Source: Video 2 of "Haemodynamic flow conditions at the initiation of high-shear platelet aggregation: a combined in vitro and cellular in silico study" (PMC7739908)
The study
The authors perfuse porcine whole blood or platelet-rich plasma through collagen-coated microfluidic channels with a narrowed (stenotic) section, and compare the experiments with cell-based and continuum flow simulations, to examine the role of high shear in platelet aggregation.

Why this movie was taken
It is the example whole-blood experiment in the authors' new chip (van Rooij's flow chamber). Heparinized porcine blood is driven by a constant pressure head (flow rate 2.4 × 10⁻⁹ m³/s) at room temperature through a PDMS-on-glass channel coated with type I collagen and pre-rinsed with saline buffer. Single top view, bright field, 5× objective, no fluorescent label; in whole blood, platelet aggregates are read as lighter areas than the surrounding blood. Vertical dashed lines mark the edges of the stenotic section, where channel height is halved. The paper gives flow as left to right. Channel width 480 µm, stenosis length 150 µm (nominal); images taken twice a second; playback 5× real speed; no clock or scale bar.

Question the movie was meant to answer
Do platelet aggregates form in flowing whole blood, and if so where and when, relative to the stenotic section?

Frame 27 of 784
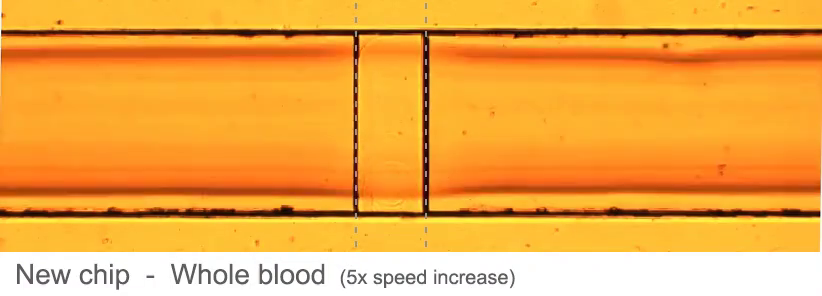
Whole porcine blood is entering a collagen-coated channel, where red cells, plasma, platelets and von Willebrand factor (VWF) meet a surface that mimics an injured vessel wall. In other work, red cells crowd the core of the stream and push platelets outward. Plasma VWF binds collagen, strong shear or elongation stretches it, and platelets tether through GPIb. They then activate and link to one another through integrin αIIbβ3. Heparin restrains thrombin, so any growth here should depend mainly on platelets and VWF rather than fibrin. Halving the channel height raises velocity and wall shear in the stenosis and makes blood accelerate on entry and decelerate on exit; the experiment asks whether and where that triggers aggregation.

For now, blood has only begun to displace the saline rinse: the first faint trace of red cells arrived about 2 s ago. Red cells absorb most light in two lengthwise bands near the edges of the stream, while its middle is still dilute. Pale, sharply bounded margins roughly 25–30 µm wide line both side walls, too wide for an ordinary cell-free plasma layer. The bands bend toward the walls within the stenosis and back again beyond it. The stenosis is paler, as expected from a shallower layer of red cells, so that paleness alone is not platelet accumulation. No distinct pale aggregate is visible on either side of the constriction or within it.

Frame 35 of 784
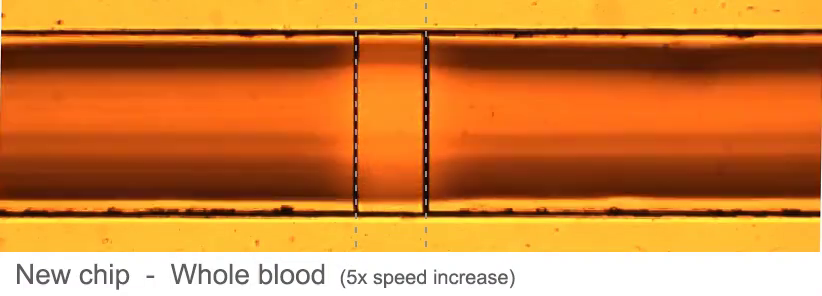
Red cells are rapidly replacing the saline rinse, so the collagen-coated surface is only now meeting something close to whole blood. Absorption by haemoglobin deepens along the whole channel in quick steps, and the pale side margins narrow, which supports leftover saline rather than a stable cell-free plasma layer. Red cells remain densest in the two bands near the stream's edges, which broaden inward, and the middle of the stream is still more dilute.

Simple parabolic flow should fill the fast centre first, so these bands probably reflect how blood and saline were layered at the inlet. They run lengthwise with little lateral mixing, as laminar flow predicts.

The stenosis darkens too but stays paler, consistent with its shallower layer of red cells. The soft pale zones just outside both its edges appeared with the incoming blood, so they probably reflect red-cell distribution or optics at the height step. No discrete aggregate is visible; any platelet tethering is below detection.

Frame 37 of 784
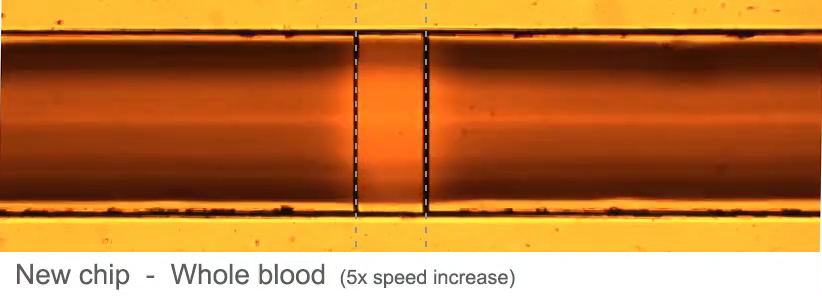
Red cells are now filling the dilute middle of the stream, so the collagen in both the deep channel and the stenosis is meeting blood closer to full haematocrit. Haemoglobin absorption deepens abruptly across the former central gap, both upstream and downstream. Only a thin, paler lengthwise streak remains near mid-channel, probably a last filament of saline-diluted blood. It keeps its lateral position past the stenosis, as expected if the constriction accelerates the blood without mixing it sideways. Pale margins persist along the side walls, where flow is slowest and saline clears last.

The stenosis darkens less, as its halved light path predicts, so its growing contrast with the deep channel is not evidence of aggregation. The pale zones outside its two edges look nearly symmetrical, whereas platelet capture would probably favour one side because flow accelerates on entry and decelerates on exit. More red cells should increasingly push platelets toward the walls, but no aggregate is visible yet.

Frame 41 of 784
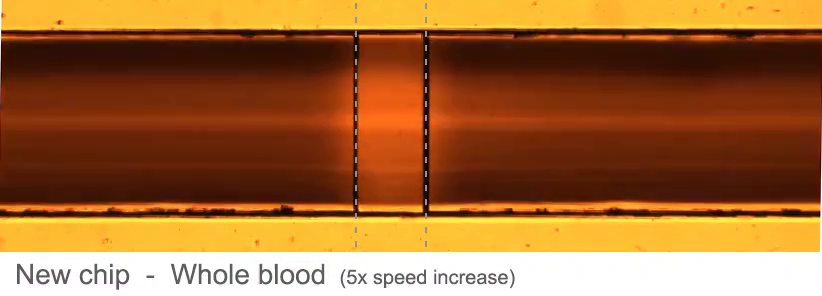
Red cells are now approaching full haematocrit across most of the channel width, so nearly all of the collagen surface faces whole blood. Haemoglobin absorption deepens at every step, and the side between the central streak and one wall fills fastest, while the opposite half lags slightly. The streak survives as a narrower, dimmer filament running through the stenosis, which fits a last trace of saline-diluted blood in laminar flow. The pale margins thin, most clearly along one side wall, as the slowest layers clear.

The pressure head is constant, so replacing saline with more viscous blood probably slows the flow while raising viscosity. Wall shear stress, set mainly by the pressure drop, should therefore change less than velocity.

The stenosis and the pale zones outside its edges darken along with the blood. Growing platelet aggregates would resist that darkening or become paler, so this supports red-cell dilution or optics as their cause. No aggregate is visible.

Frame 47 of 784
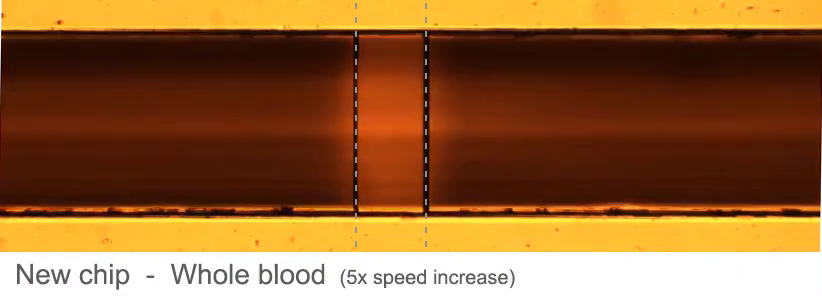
Red cells are clearing the last diluted layer from the channel, so whole blood is close to uniform over the collagen both upstream and downstream of the stenosis. The mid-channel streak fades progressively along its whole length and is now little more than the edge between a slightly paler half of the stream and a denser one. That edge still runs straight through the constriction, so laminar layers of different haematocrit persist with little sideways mixing.

Haemoglobin absorption also deepens in the stenosis, again without any patch staying pale. The pale zones outside its two edges shrink and dim with it, and remain strongest where the streak crosses. This favours residual dilution, or light scattered from the brighter stenosis, over attached platelets, which should hold their place as the blood darkens.

Platelets and VWF may already be binding collagen as layers too thin to displace red cells visibly, but no aggregate is detectable. The darkening blood is becoming a better background for spotting one.

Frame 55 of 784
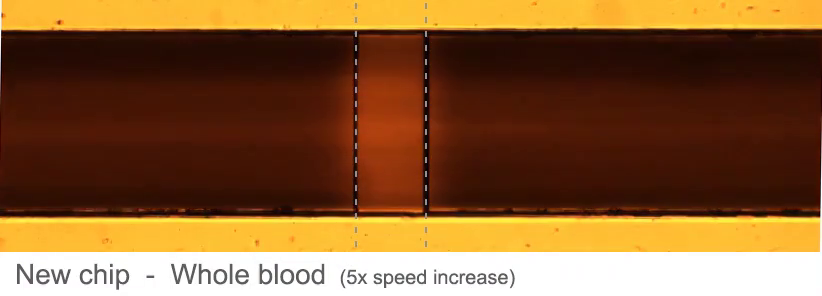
Red cells have now reached even the slowest layers beside the side walls, so the collagen faces nearly undiluted whole blood across the channel's full width. The pale margin along one side wall, the last clear remnant of saline, shrinks to a faint, broken line. The mid-channel streak almost vanishes both upstream and downstream, and the stenosis becomes darker and more even. Haemoglobin absorption is still deepening, so washout is nearly but not fully complete.

The pale zones outside the stenosis edges keep dimming but do not disappear. Because they persist on both sides as the streak fades, scattered light or optics at the height step now seems a likelier cause than residual dilution.

Platelets and VWF are probably reaching the collagen throughout, but no patch resists the darkening, so no aggregate is detectable. In the deep channel, a thin platelet layer would be masked by the red cells sharing its light path; only an aggregate thick enough to displace many of them should show.

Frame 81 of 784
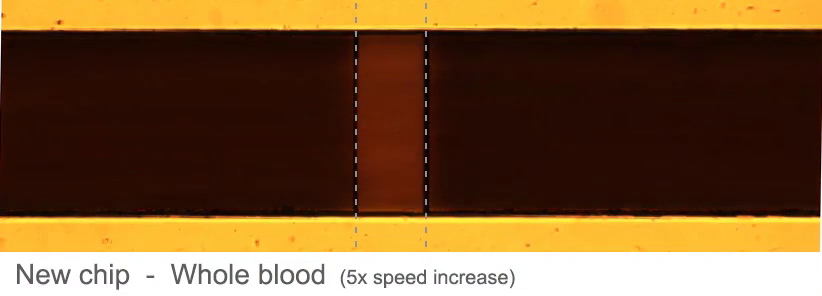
Whole blood has now displaced nearly all the saline, so the collagen faces blood close to full haematocrit. Red cells absorb almost all the light in the deep channel both upstream and downstream, and the stenosis approaches a dim, nearly even tone with only faint lengthwise streaks, though it is still darkening slightly.

Clearance was not smooth. The mid-channel streak briefly returned, then two parallel pale bands ran through the stenosis, and finally a single filament crossed the half of the stream nearer one side wall; each vanished within a second or two. They were probably late pockets of diluted or red-cell-poor blood drawn out along the streamlines; attached platelets would have stayed in place.

The pale zones outside the stenosis edges have almost disappeared, fading much faster than the contrast of the stenosis itself. The unchanged height step alone therefore cannot explain them. Residual dilution fits, as does light scattered from the stenosis and increasingly absorbed as the blood grew denser.

No aggregate is visible. VWF and platelets may be binding collagen, but too thinly to displace red cells detectably. A pale patch that now appears and holds its position would be much stronger evidence of aggregation.

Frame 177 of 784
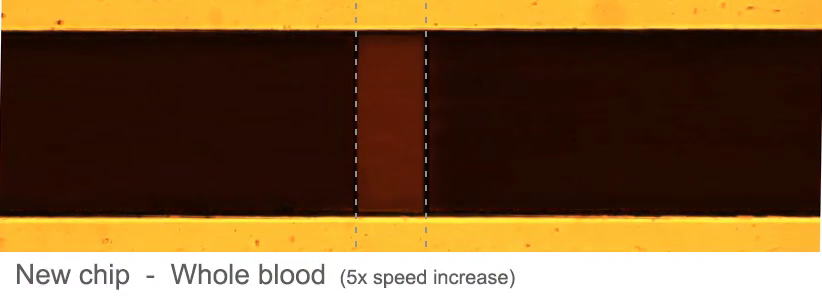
Whole blood has reached a steady optical state over the collagen, and platelet aggregation, if under way, is still in a silent phase. Red cells darken the stenosis slightly further early in this interval, erasing its last lengthwise streaks, and its tone then stays nearly constant. The faint pale zones outside the stenosis edges are now gone, confirming that they were not attached platelets.

No pale patch appears and holds its place inside the stenosis or on either side, although about half a minute has passed since red cells first arrived. High shear alone has thus not produced immediate visible aggregation. A lag is expected: plasma VWF must bind collagen and unfold, and tethered platelets must activate and recruit others before they displace enough red cells to transmit light. Experiments with porcine blood in this chip design gave lags of 26–87 s (PMC7596481). Those steps are probably beginning, but nothing here shows them. The nearly opaque deep channel could hide early deposits better than the shallower stenosis.

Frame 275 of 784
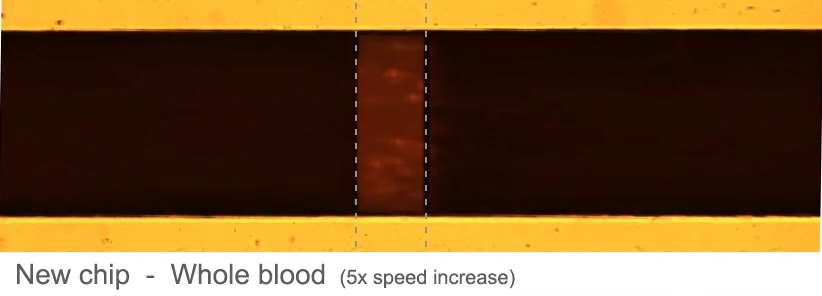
Platelets have begun forming visible aggregates inside the stenosis, ending the silent phase. Faint lengthwise pale smears appear first, then condense into several separate patches that hold their positions and slowly brighten. Saline remnants would wash through, so attached masses displacing red cells fit much better.

Most patches lie from the middle of the constriction toward its outlet, while the strip just inside the entrance stays nearly even. Several have tails pointing downstream, which could be platelets added in the aggregate's lee or a red-cell-poor wake. Scattered starting points suggest local capture sites, perhaps where VWF is well anchored to collagen. High shear probably unfolds that VWF, letting GPIb catch fast platelets before αIIbβ3 stabilizes them; ADP carried downstream could help explain the outlet bias.

No comparable patch appears upstream; only very faint streaks lie just beyond the outlet. This favours high shear as the trigger, though the deep channel's opacity could hide thin deposits.

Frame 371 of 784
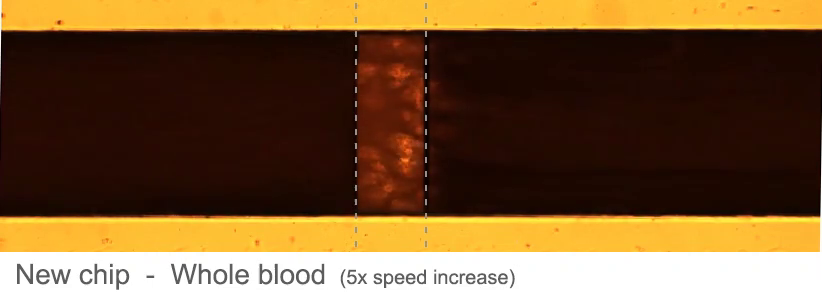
Platelet aggregates have moved from initiation into sustained growth, and neighbouring ones are fusing. Patches seen earlier stay anchored as they brighten, so platelets are replacing ever more of the red cells in the light path. Two aggregates in the outlet half broaden across the flow and merge into the largest, brightest mass, with the clearest gain late in the interval. Activated platelets probably release ADP and thromboxane A2, recruiting others through αIIbβ3, while blood squeezed around each mass may stretch more VWF.

New deposits also line the outlet edge, and a few appear near the entrance, so the entrance strip is no longer uniformly spared. The outlet bias remains, but much of the stenosis can evidently support capture. Darker gaps show red cells still occupying the space between aggregates, so the section is not fully blocked.

Just beyond the outlet, small pale tufts strengthen beside dark lengthwise streaks. These may be attached platelets or red-cell-poor wakes; their persistence near the edge makes some attachment plausible. Upstream still shows no aggregate.

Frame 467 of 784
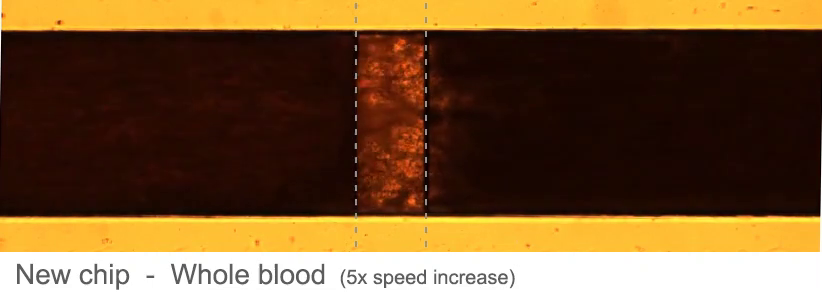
Platelet aggregates are consolidating into two broad, porous-looking masses that occupy much of the stenosis, most heavily toward its outlet. The brightest core dims early even as its mass spreads, suggesting local remodelling, shedding or red-cell entry rather than simple thickening. Patches in the other half then fuse toward the outlet. Some deposits also enlarge nearer the entrance, but the outlet part gains far more, so the outlet bias grows stronger. Platelets probably accumulate best where blood has already passed along activated aggregates, or near the sudden expansion; the movie cannot separate these.

Sharp dark grains spread through both masses, probably red cells trapped or slowed among the platelets, though image sharpening may exaggerate them. The lane between the masses stays smooth and darker, as expected where red cells still stream past and blur. Flow is probably being funnelled through it, where locally higher shear could hinder attachment.

Beyond the outlet, one tuft lengthens downstream in place, strengthening the case for attached platelets.

Late on, faint mottling appears across the upstream blood. With a constant pressure head, growing resistance should slow flow, so this may be red-cell clustering in slower blood; it does not yet show upstream platelet aggregates.

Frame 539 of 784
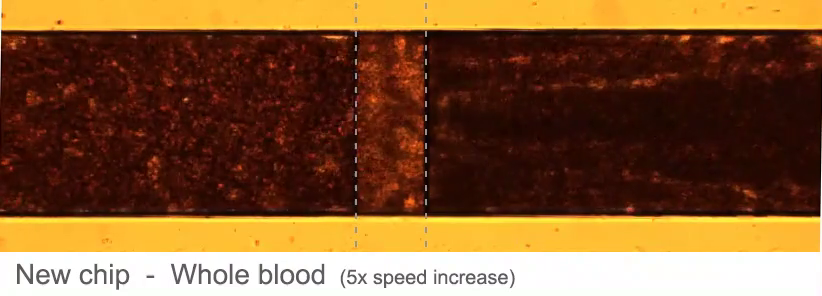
Blood flow is slowing sharply, probably because platelet aggregates obstruct the stenosis, and red cells cluster in the deep channel. The faint upstream mottling rapidly becomes coarse and spreads across the full width. At first it changes too fast to follow; then its pale specks can be tracked downstream, falling from about a sixth of the channel width per half second to about a thirtieth within roughly 7 s. They therefore fit plasma gaps between drifting red-cell clusters better than attached platelets. In other work, plasma proteins such as fibrinogen bridge red cells into rouleaux (PMC5554189), when shear is too low to separate them.

Downstream, this texture starts beside the side walls and later extends inward as long pale streaks, while the middle stays darker, smoother and, once it can be tracked, faster. That pattern suggests a residual jet from the lane between slower margins; the streaks could be red-cell-poor plasma or shed platelet material.

Inside the stenosis, the lane pales with arching streaks partway through but darkens again by the end, so it has not visibly filled with platelets. Its borders blur mainly because the two masses dim, perhaps through red-cell entry or remodelling, while several outlet patches stay anchored. Complete blockage is not shown.

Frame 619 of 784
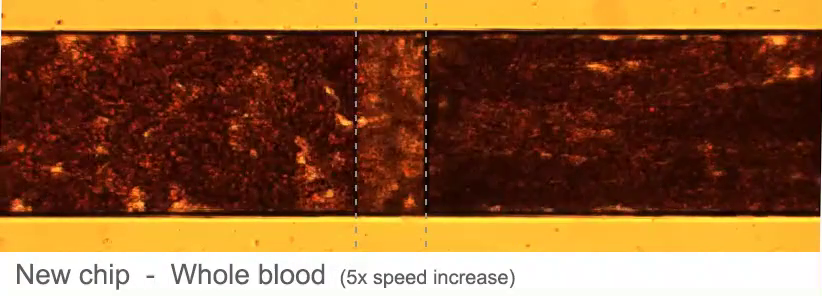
Blood now creeps toward an obstructed stenosis, slowly enough for red cells to gather into large clusters. Upstream pale patches can be followed downstream while roughly keeping their shape, even beside the side walls, so they are not wall-attached aggregates; their speed falls by roughly half over the interval, to just under 20 µm/s. They are probably red-cell-poor plasma between clusters, as low shear no longer breaks up rouleaux, though drifting platelet clumps could contribute.

The lane between the aggregates still leaks. Early on, a compact pale body opens at the entrance, stretches along the lane as a bright streak and is gone within about a second; the upstream blood is briefly faster as it passes. A thinner strand follows, and late in the interval another bends and reaches into the same lane. Flow evidently converges there, and red-cell-poor plasma probably slips through more easily than clustered cells.

Downstream, the smooth dark middle retreats away from the outlet as grainy blood replaces it, so the jet inferred earlier has largely died out. Pale patches there also creep downstream.

Inside the stenosis, several outlet-edge patches stay anchored; the rest dims slightly and then recovers, without clear growth. With delivery this slow, platelet growth is probably starved.

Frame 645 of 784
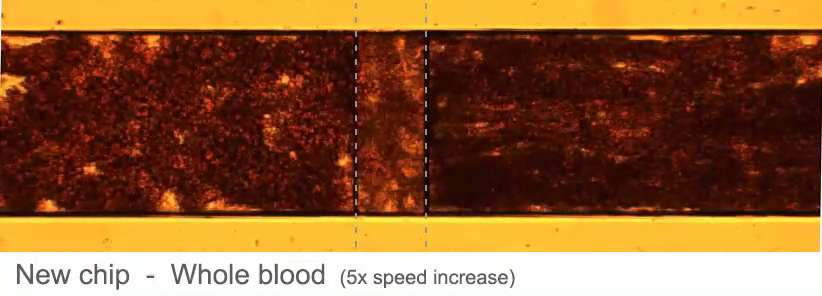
The stenosis is still leaking: blood creeps through it as a nearly solid column while red cells stay clustered. Upstream patches keep their shape and shift by roughly a fifth of the channel width, with patches beside the wall covering almost the same distance as those farther in. This plug-like motion fits red-cell networks that resist shearing, perhaps sliding on a thin plasma layer. The advance is slower late in the interval.

The strand in the mid-width lane drains away early. A pale cluster near one side wall then reaches the entrance and shrinks as if being drawn in, while the corner of the stenosis beside that wall brightens. Some plasma therefore probably leaks along the wall as well as through the lane. Downstream streaks creep by a similar amount, so blockage is incomplete.

From upstream, a sharply bounded, branched pale body drifts in. It could be a red-cell-free plasma gap between clusters or a loose platelet-rich clump; bright field cannot tell.

Within the stenosis, outlet-edge aggregates remain anchored, and the lane darkens as red cells refill it behind the strand. No clear new platelet growth is visible, consistent with slow platelet delivery.

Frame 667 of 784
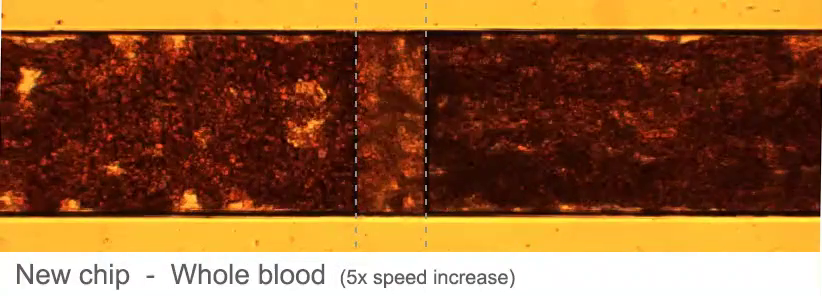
Platelet aggregates still throttle the stenosis without sealing it, so the red-cell networks keep creeping toward a leak. Upstream pale patches, including those along the side wall, advance together by about an eighth of the channel width. That is somewhat slower than over the previous interval, consistent with high resistance and continued plug-like motion.

The clearest change is just upstream of the entrance, where a diffuse pale cluster brightens into two lobes as it drifts, moving slightly farther than the patches behind it. Red cells are evidently leaving its light path. The network may be pulling apart as flow accelerates toward the leak, opening a plasma gap; a compacting platelet clump is possible but less supported. The last remnant of the small cluster at the entrance disappears, consistent with entry into the constriction.

The branched body moves fully into view and becomes more compact, so it is deformable, but its identity remains uncertain. Outlet-edge aggregates stay anchored and the stenosis as a whole barely changes, apart from the pale wall corner fading as red cells return; no new platelet growth is evident.

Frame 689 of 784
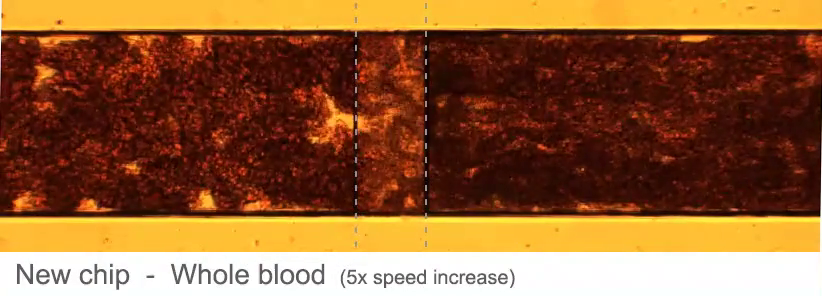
Blood is now being drawn visibly into a narrow leak near mid-width, so the platelet aggregates still restrict the stenosis without sealing it. The two pale lobes just upstream drift closer, merge and are pulled into a pointed funnel. Its tip crosses the entrance, then lengthens into a bright tongue with a fainter streak continuing inside. This converging, accelerating stretch develops mostly in the second half of the interval.

Upstream patches advance together by only about a tenth of the channel width, while the funnel's tip moves much farther. The red-cell network therefore still creeps as a plug but yields where flow focuses. As the tongue enters, the whole network upstream speeds up by roughly 40%, so the leak limits the flow and passes this material more easily than clustered red cells. The tongue transmits nearly as much light as the cell-free surroundings, so red cells are almost absent from it; its fluid-like deformation favours plasma, perhaps drained from the network, though a soft platelet strand remains possible.

The branched body fades and loses its sharp outline as red cells re-enter its light path, which also favours a plasma gap. Outlet-edge aggregates hold their places without clear growth.

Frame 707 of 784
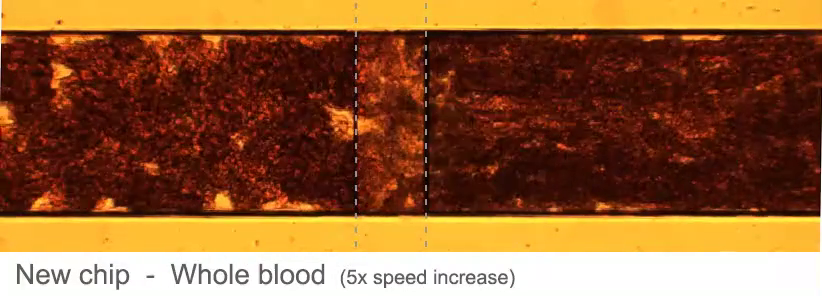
The leak through the platelet-obstructed stenosis is passing red-cell-poor bodies one after another, with denser blood between them. The funnel's neck thins as its tongue stretches inside, and the remaining pale material then gathers into a compact body against the entrance. That body drains inward and almost vanishes. A new pale patch soon opens at nearly the same place and pushes a second tongue across. Upstream blood moves faster while the first body drains and then returns to its earlier pace without stopping, so repeated plugging of the pore is not needed. Red cells are more likely being pulled apart where flow converges, opening plasma gaps that then slip through; soft platelet clumps squeezing through would look similar.

After the first body drains, a small pale patch appears just beyond the outlet, nearer one side wall. It may be that plasma emerging, though its path through the stenosis cannot be traced.

Upstream patches still creep forward together, by just under a tenth of the channel width. The formerly fading body brightens again, so its earlier dimming was not lasting red-cell refilling. Outlet-edge aggregates stay anchored without clear growth.

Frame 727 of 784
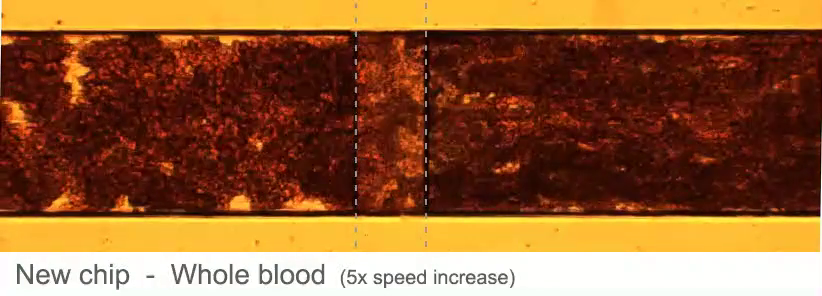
The leak through the platelet-obstructed stenosis swallows the second red-cell-poor body whole, and red cells then take its place. The body first compacts against the entrance while its tongue stretches inside into a thin, curved streak reaching toward the outlet. Its remainder then drains quickly, within about 3 s of the start of the interval. Such complete deformation favours plasma over a cohesive platelet clump.

A pale patch just beyond the outlet brightens soon afterward, at roughly the lateral position to which the streak pointed, and lengthens downstream. This strengthens, without proving, a plasma path through the stenosis.

Faint red-cell streaks now run into the entrance and no third pale body forms, so the leak carries clustered blood again.

Upstream patches advance together by just under a tenth of the channel width, slightly faster while the body drains and then back to the earlier pace, so the obstruction has not lastingly changed. The inlet side of the stenosis dims as red cells enter, while outlet-edge aggregates stay anchored without clear growth.

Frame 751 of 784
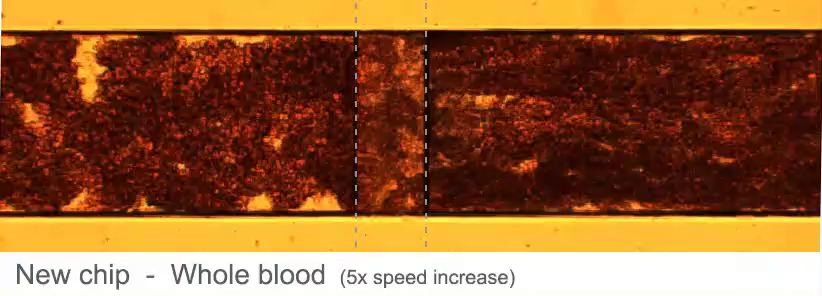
Blood keeps creeping through the leak between the platelet aggregates, but more slowly, while its red cells draw closer together and open cleaner plasma gaps. Upstream patches, including those at the side wall, advance together by roughly a tenth of the channel width, and a patch beyond the outlet moves a similar distance. The creep slows by about a quarter over the interval, so resistance is probably rising although the obstruction is not sealed.

The branched body moves with the blood but broadens and becomes evenly pale, as does a wall patch near the entrance. Cohesive red-cell networks contracting and expelling plasma could explain this; a loose platelet clump remains possible.

No new pale tongue enters the stenosis. Its middle darkens further, probably as red cells occupy the leak behind the earlier plasma, and these may add resistance. Just beyond the outlet, the pale patch lengthens and fuses with its neighbours while drifting downstream, consistent with plasma that has passed through. Some outlet-edge aggregates hold their places, though one near mid-width dims; no clear platelet growth is visible.

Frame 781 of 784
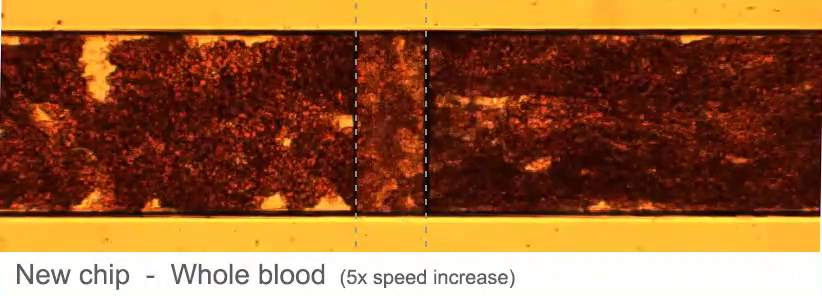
The platelet aggregates still hold the stenosis nearly shut, and the remaining leak has probably tightened. Upstream patches, including those at the side walls, keep their spacing but advance by only about a twentieth of the channel width, ending at roughly 4 µm/s, clearly slower than before. Higher resistance from aggregates or lodged red cells, or stiffening red-cell networks, could explain this.

Late on, a new pale gap opens just upstream of the entrance near mid-width, where the earlier bodies were drawn in, and it brightens as it reaches the edge. Because it forms locally, it supports clustered red cells being pulled apart where flow converges on the leak.

Pale streaks beyond the outlet still creep downstream, so blockage is incomplete. Outlet-edge aggregates stay anchored without clear growth. Over the whole movie, anchored aggregates appeared after a lag, mainly within the stenosis and its outlet; the later upstream patches moved with the blood.

